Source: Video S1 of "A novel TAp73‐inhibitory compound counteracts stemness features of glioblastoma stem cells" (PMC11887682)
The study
The authors work with human glioblastoma stem-like cell lines grown in culture. They inactivate the gene TP73 by CRISPR/Cas9 in one of these lines, G144, and separately test natural compounds on glioblastoma cells, to ask what p73 does in the stem-cell features of these cells.

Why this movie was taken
It is the untreated, unedited reference for cell shape, to be compared with a similar movie of TP73 knockout cells. G144 parental cells, derived from an adult patient's tumour, were seeded at low density (1250 cells per square cm) as an adherent culture in serum-free medium. Imaging began 24 h later at 37 °C and 5% CO2. There is no fluorescent marker: this is a single grey transmitted-light view, described as phase contrast, taken on a Zeiss LSM800 with its ESID detector. Images were taken every 5 min; the file has 109 frames, so about 9 h if every image was kept. No clock or scale bar is visible in the first and last frames.

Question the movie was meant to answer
What shapes do parental G144 cells have when sparsely plated, and how do individual cells behave over time?

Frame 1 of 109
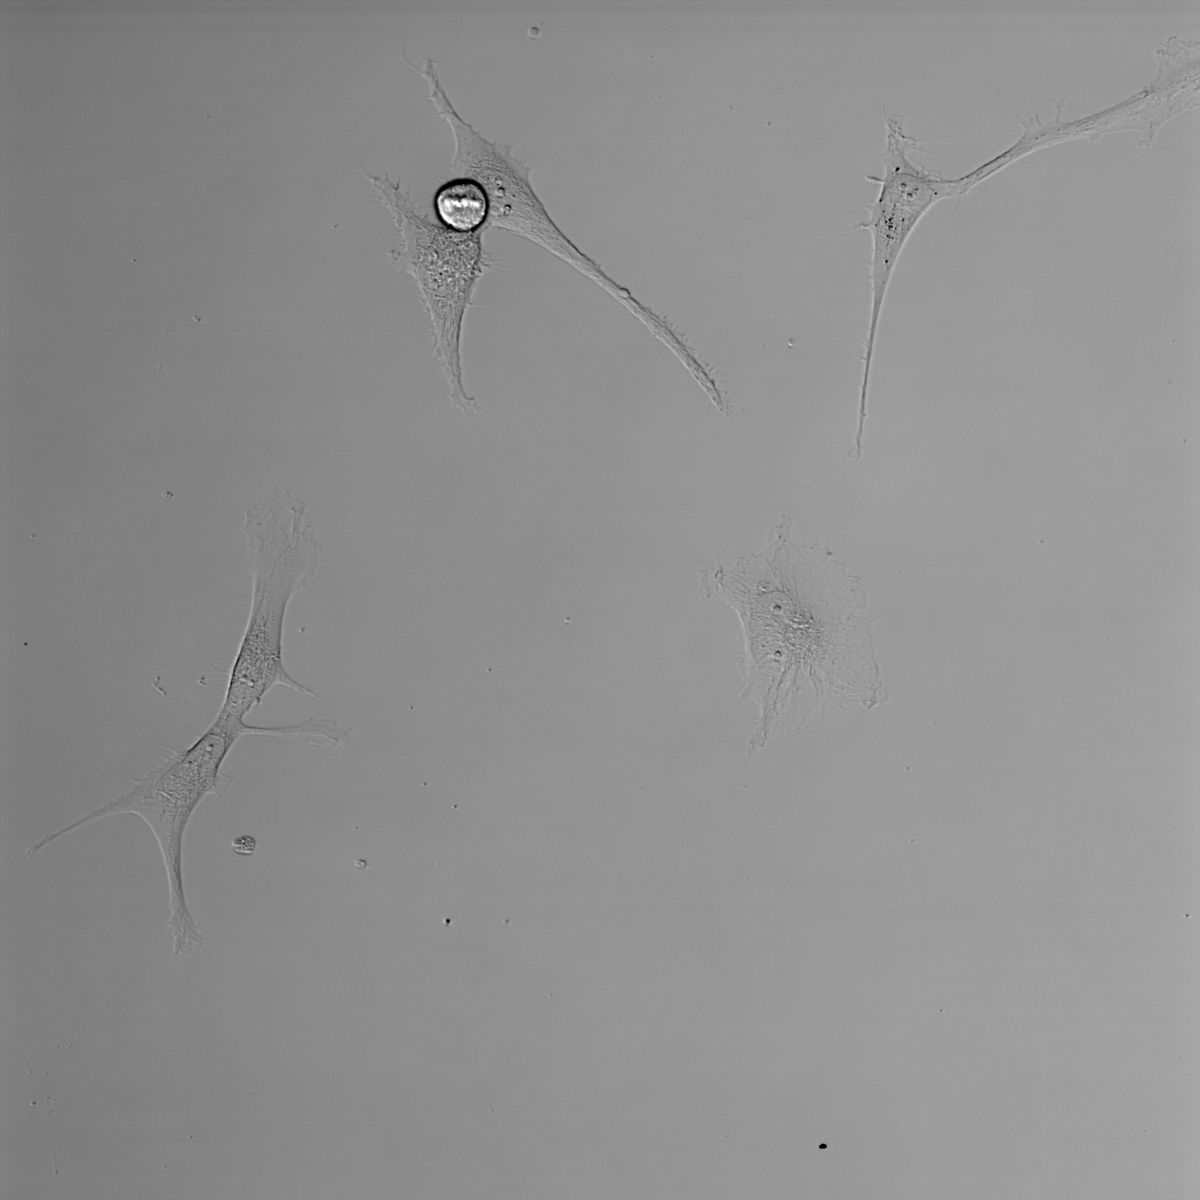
Glioblastoma stem-like cells such as G144 keep neural-progenitor features in serum-free adherent culture. Their shape reflects a balance: actin polymerisation pushes out lamellipodia and filopodia, microtubules support long processes, adhesions grip the substrate, and myosin contracts the body and retracts the rear. Plated this sparsely, each cell must set its own polarity with few neighbours, so the movie asks which shapes unedited cells adopt and how stable they are, as the reference for cells lacking p73.

A day after seeding, the cells are well attached and mostly elongated. One extends a process several cell-body lengths long. Another sends a thin arm from a narrow body, while a long process meets its other side; together they look bipolar, like a neural progenitor or radial glial cell, but that process is thinnest at the body and broadens outward, so it may belong to a neighbour outside the field. Fine filopodia fringe the processes, probably probing the substrate or left as retraction fibres. Shape already varies, though: a solitary cell lies flat with a broad, thin lamella on one side, and two branched cells touch end to end.

Between two spread cells sits a rounded, highly refractile cell. Its sharp outline and transverse central band suggest mitotic rounding, perhaps with a metaphase plate, but a loosely attached or dying cell could look similar; the next frames should decide. Direction of migration cannot be read from one frame.

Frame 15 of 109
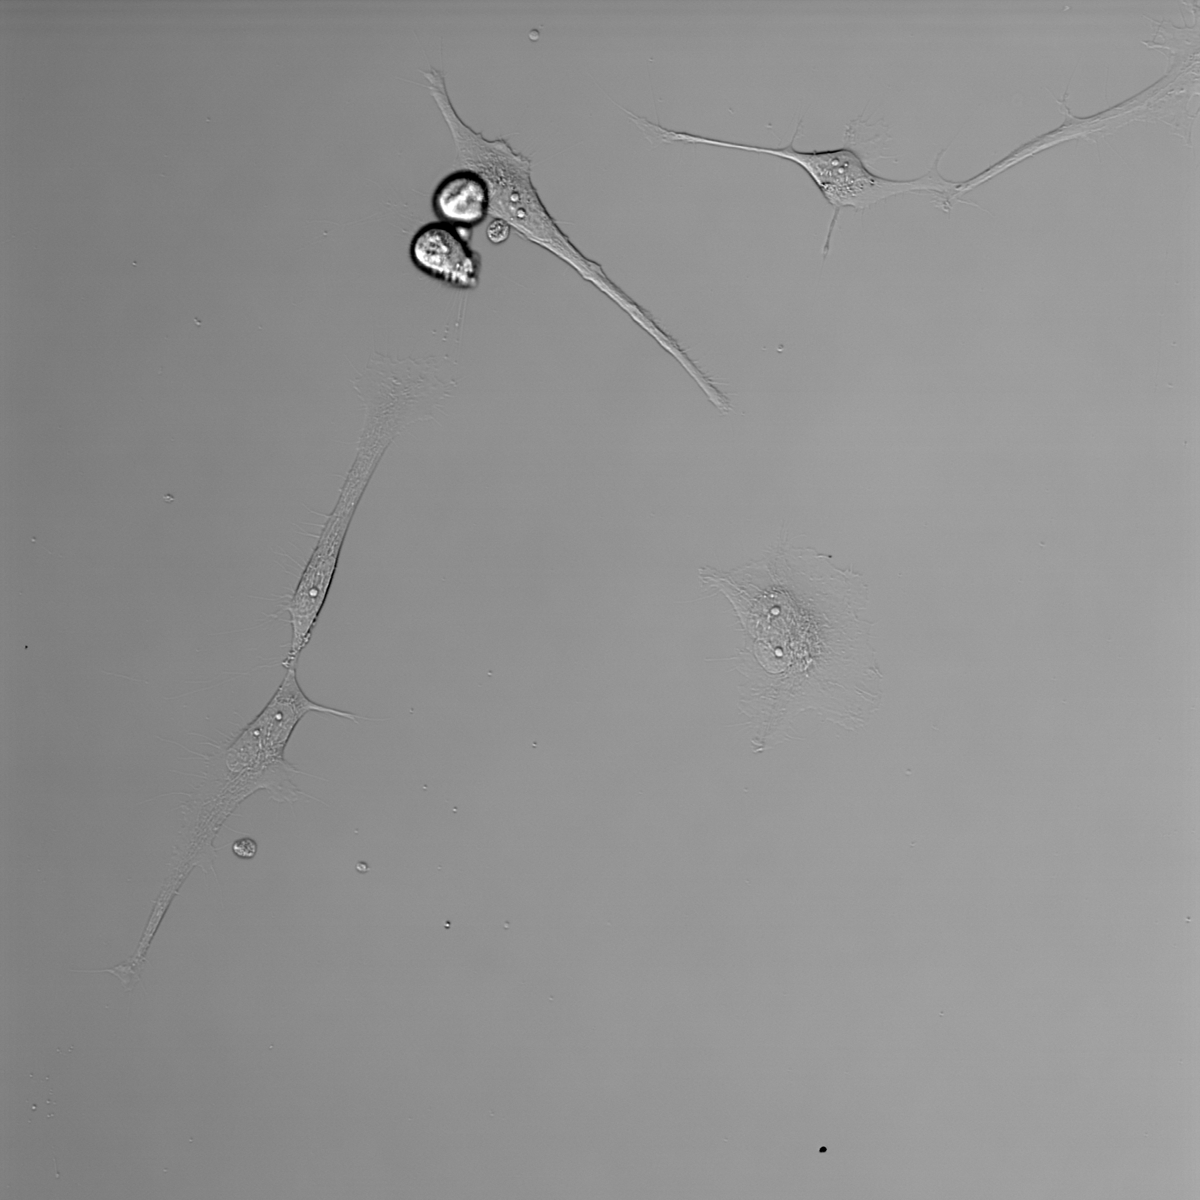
The granular spread cell beneath the round one gives up its adhesions: its arms withdraw, its body contracts to a teardrop and then rounds up with surface blebs, mostly within about 25 min, leaving thin retraction fibres on the substrate and a short neck joined to the round cell. Blebs mean contractile cortex is pushing membrane off in places; this could be mitotic rounding or early death, and its ragged outline leaves both open. The original round cell has not divided in about 70 min. Its band gives way to a granular patch within 10 min, and streaks return near the end, as a metaphase plate would look face-on and then edge-on while the cell rolls; delayed mitosis is likely but unproven, and loss of attachment is also possible. A small granular body drifts in on the medium and lodges beside the pair.

Elsewhere, the narrow-bodied cell repolarises: it withdraws its thin arm, sends out a branching front, then extends a new thin process away from the long process it touches. Gaps that open between its edge and that long process suggest two cells in contact rather than one bipolar cell. Probably competing protrusions are being selected as microtubules stabilise one. The touching pair straightens into a bipolar chain, losing side arms as the upper cell's body advances behind a longer leading process.

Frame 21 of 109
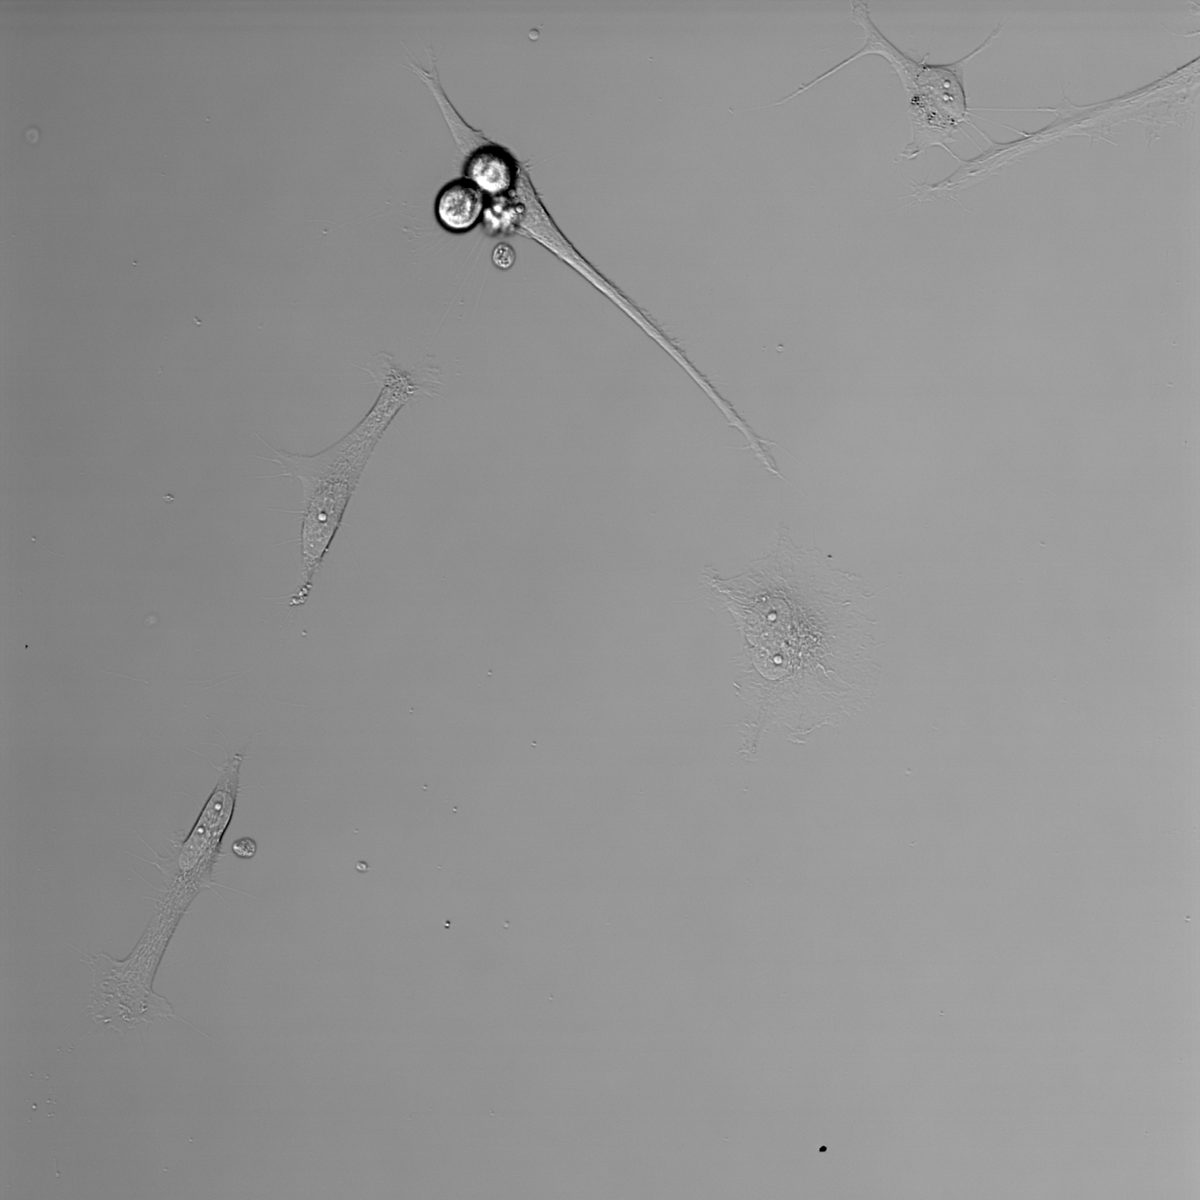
The touching pair now splits as each cell pulls toward its own front. The lower cell's body glides away within about 15 min while a thin bridge still joins them; the bridge then gives way, both trailing ends shorten, and the lower cell spreads a fan-like lamella ahead. Opposing traction probably ruptured a weak adhesion, perhaps helped by contact inhibition. The upper cell's broad leading front thins and condenses, and a side protrusion appears as the cells part, as if it were repolarising.

The second rounded cell smooths into a sphere with radiating retraction fibres. Its blebbing trailing lobe is pinched into a knobbly cluster that lifts off the substrate but stays against the sphere, either a shed fragment or a still-attached lobe; the small granular body nearby is a separate piece that drifted in earlier. Rounding favours mitosis and the cluster could mean damage; neither cell has divided.

The narrow-bodied cell above shifts away from the long process it touched, which stays behind with a free tip and only fine contacts. That process therefore belongs to a neighbour outside the field, and the narrow-bodied cell itself is multipolar. The elongated cell beside the spheres keeps its axis and lengthens its process.

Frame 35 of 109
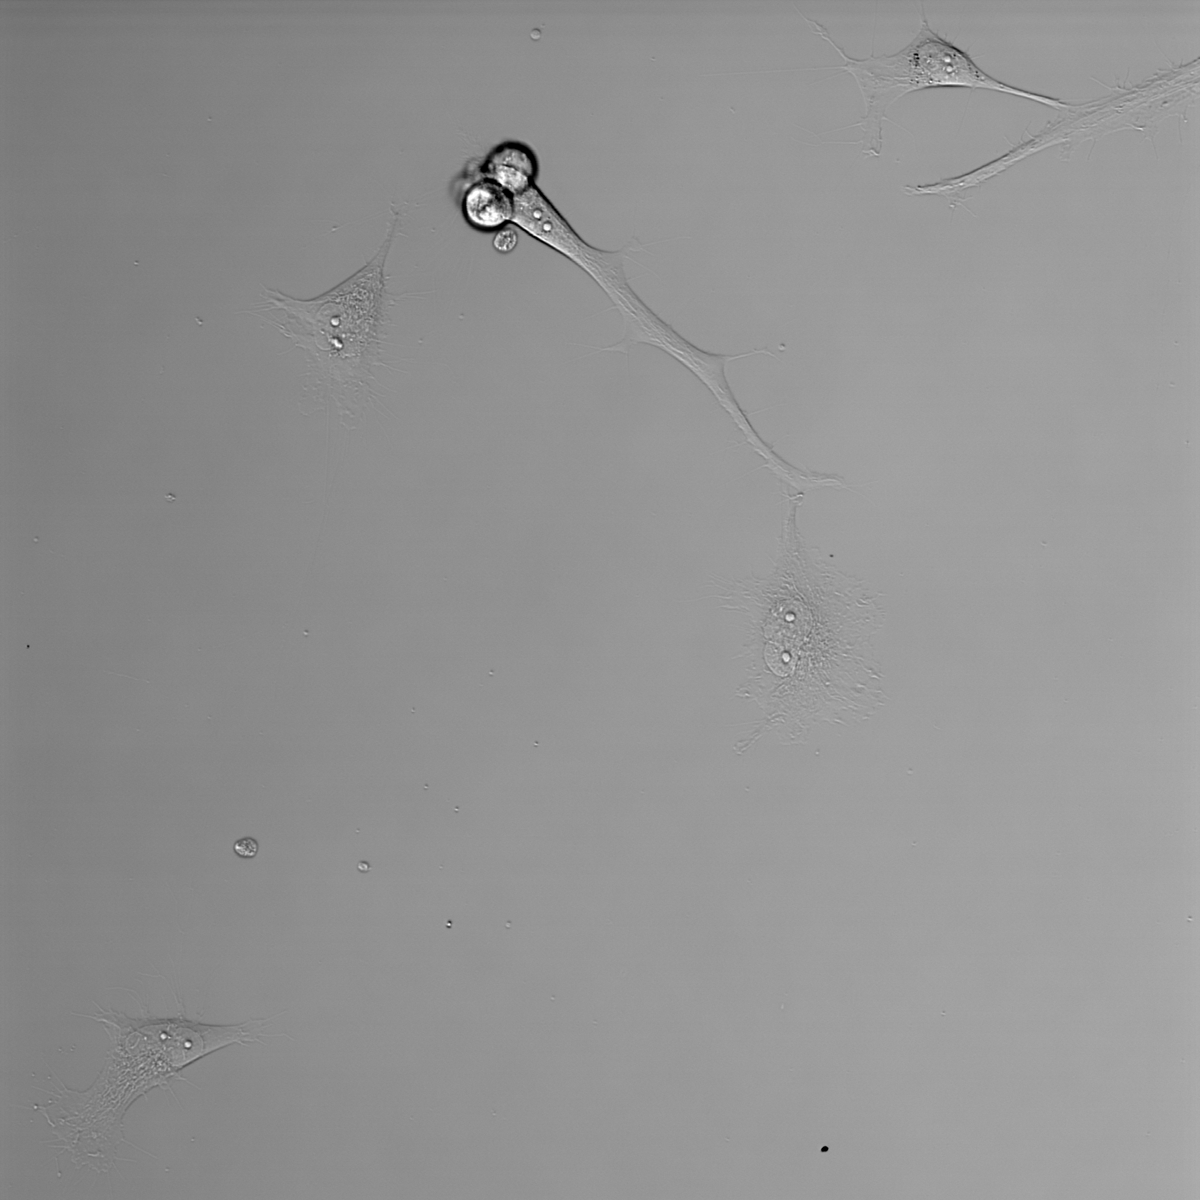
The elongated cell commits to one end. Its short rear process withdraws, and its body, with two bright nucleolus-like spots, edges forward, with both spheres following as if they adhere to it. The long process changes in character: over about 35 min the straight shaft broadens, forming curved webs and side branches. Actin-driven protrusion is probably spreading from the tip along the shaft, with tension between adhesions shaping the webs. The stationary flat cell extends a thin arm that reaches the process near its tip; whether the two adhere is not yet clear.

The separated pair keeps moving apart. The lower cell retracts its tail, spreads and then turns, while the upper one advances, becomes briefly star-shaped within minutes and settles as a broad triangle. The multipolar cell moves partly out of the field with a trailing arm tethered to its neighbour's process; the tether lets go, the cell slides back into view, and a new arm reaches the same process within about 15 min.

The upper sphere shows an oblique central band again for part of the interval, nearly three hours after the movie began, so a long-delayed metaphase is plausible. The blebby cluster shifts around the spheres while the small granular body wobbles loose beside them. The line that later crosses the upper sphere is probably the elongated cell's rear edge lying under it; no division is established.

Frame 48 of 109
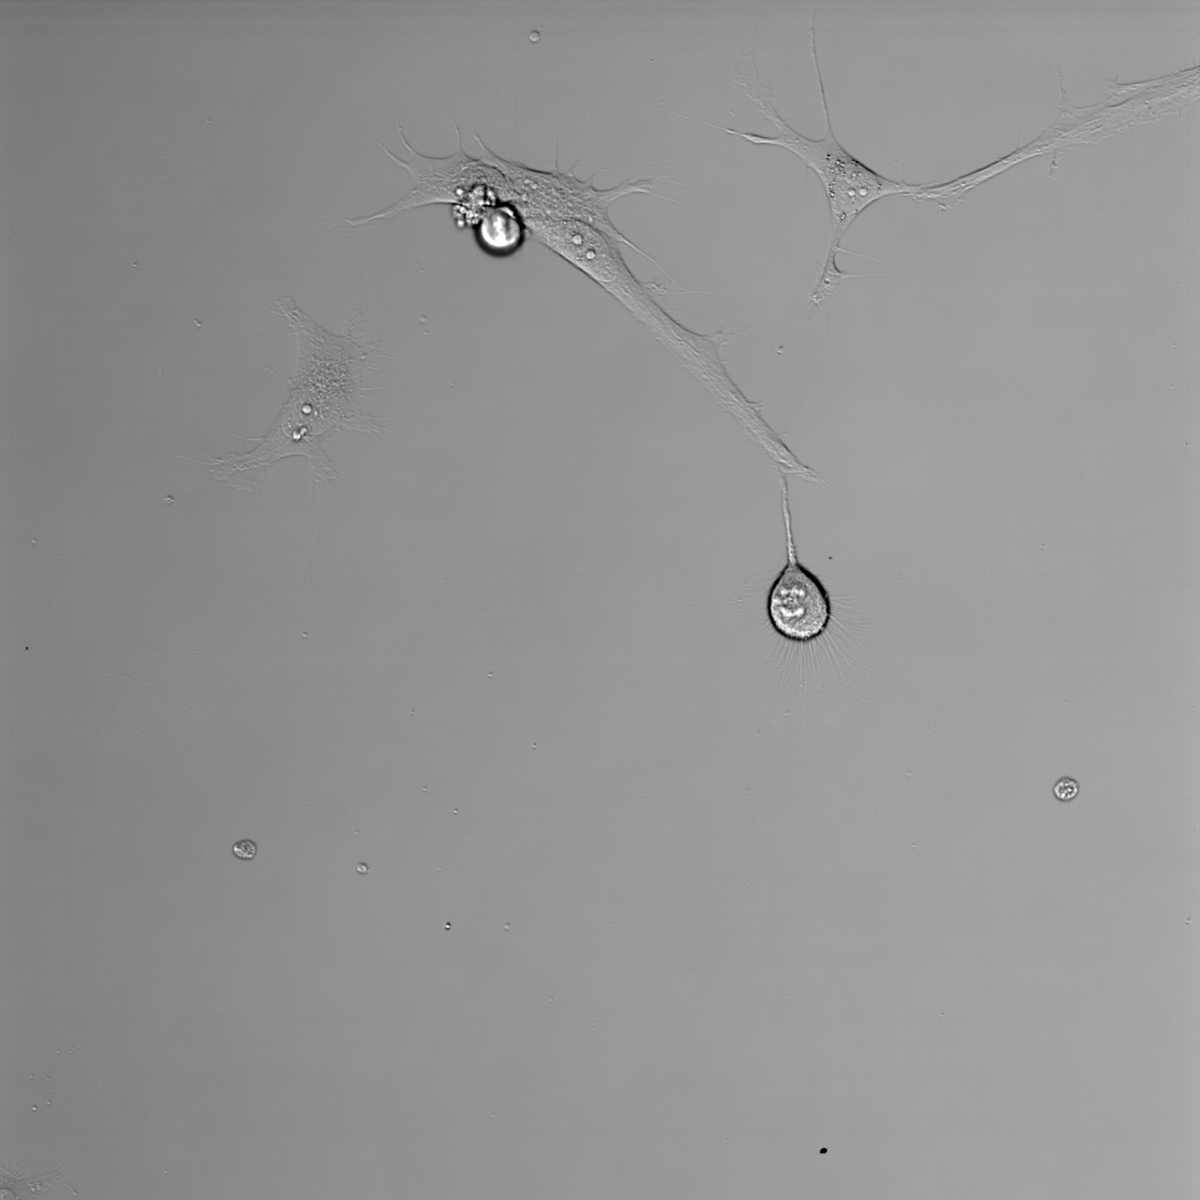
The upper sphere almost certainly divides. Its surface erupts into blebs within about 5 min, and within 10 to 15 min two similar blebby bodies lie side by side where it had been; over the next 30 min they subside into ruffles and flatten into lamellae bristling with filopodia, with a boundary line between them and paired nucleoli appearing in one. Blebbing followed by re-adhesion is typical of mitotic exit, as cortical tension falls and integrin adhesions re-form. If the band seen at the start was its metaphase plate, it spent about three hours in mitosis. Crowding hides the furrow itself. The other sphere stays round beside its blebby cluster, and a bright central bar stands across it for the last 25 min or so, resembling a metaphase plate seen edge-on. The small granular body drifts free, confirming it was not attached.

The stationary flat cell now rounds up. It stays spread for most of the interval, then contracts to a smooth teardrop in about 20 min, keeping its thin arm taut against the elongated cell's process and leaving retraction fibres. Clumped bright material in its centre and a clean outline suggest mitotic entry, still unproven.

The upper multipolar cell moves round the tip of its neighbour's process, extends an arm as far as a side branch of the elongated cell, then retracts it. The left-hand cell narrows to a spindle and re-spreads, while the lower cell migrates mostly out of the field.

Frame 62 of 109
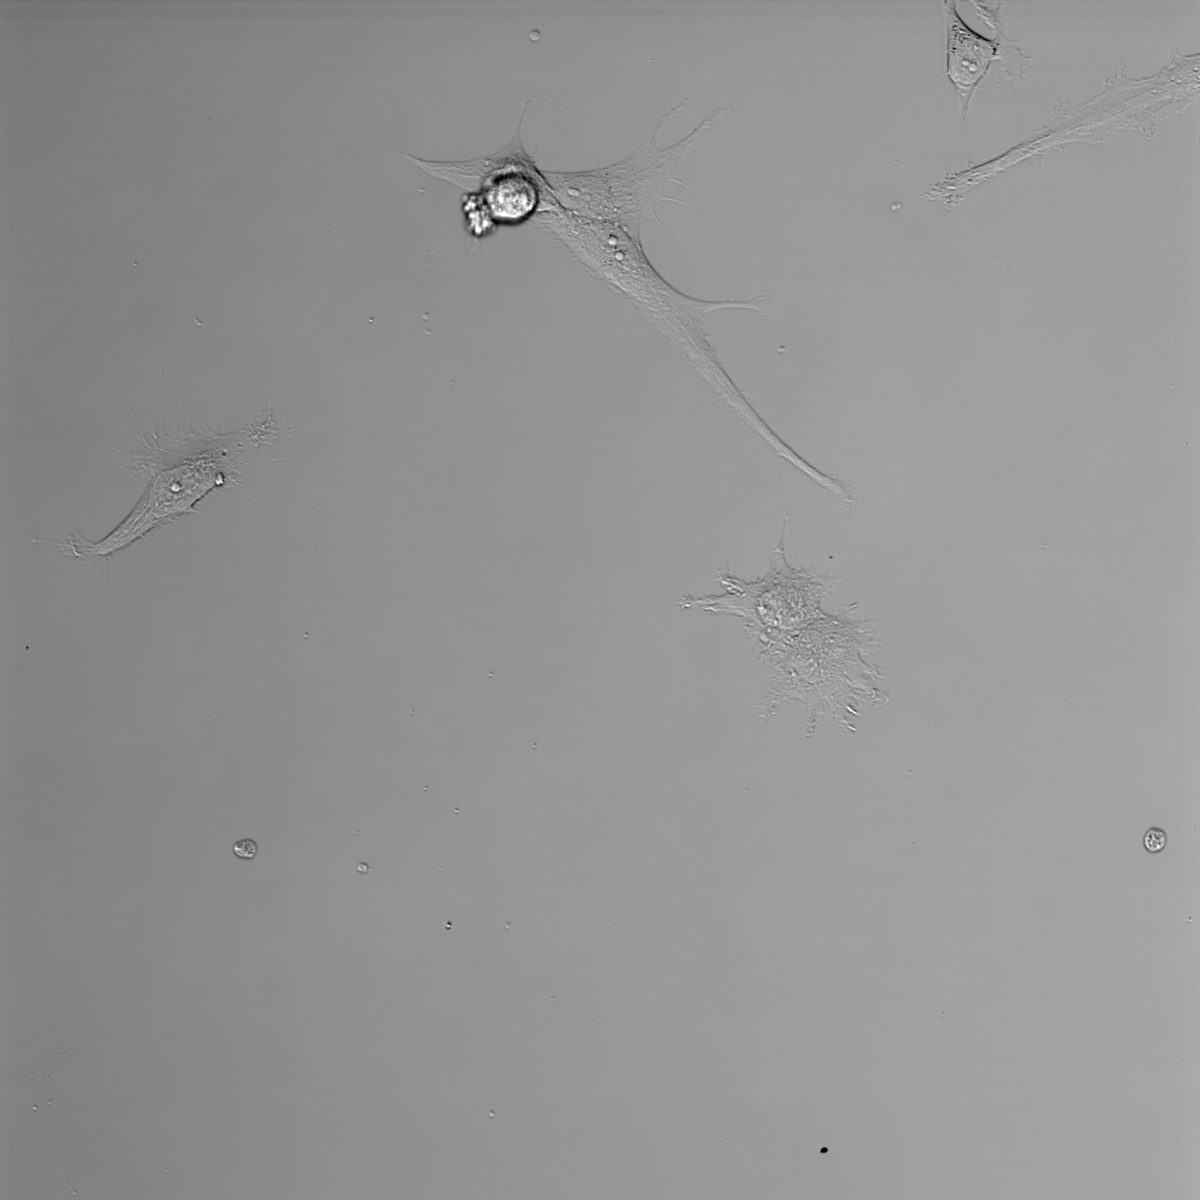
The stationary flat cell is confirmed as mitotic and divides. It retracts its remaining arm and aligns a sharp metaphase plate within about 25 min, while a thin fibre still marks the arm's old track. The plate then turns by roughly 40° in 10 min, so the spindle rotates, and 10 min later two similar-sized daughters lie across its final orientation, about 50 min after rounding. Cortical dynein pulling on astral microtubules, guided by retraction fibres, probably sets this angle, as proposed for other cultured cells (PMC7521479). Both daughters bleb over their outer surfaces, then flatten into filopodia-rimmed lamellae within about 25 min, still side by side.

The remaining sphere has stayed round for over four hours, far longer than this division took. Its central bar disappears at the start of the interval, beads and blebs crowd its surface for about 25 min, and it then smooths without dividing. The plate may have turned face-on, or the cell may have left mitosis without dividing; prolonged arrest or failing health is more likely than normal mitosis. The blebby cluster still clings to it. Beside it the two parts of the re-spread sphere keep a dark boundary between them, as expected of two sister cells.

The left-hand cell narrows into a spindle and migrates outward. The multipolar cell retracts arms, withdraws from its neighbour's process to a thin tether and moves away. The elongated cell keeps its axis but grows a side branch.

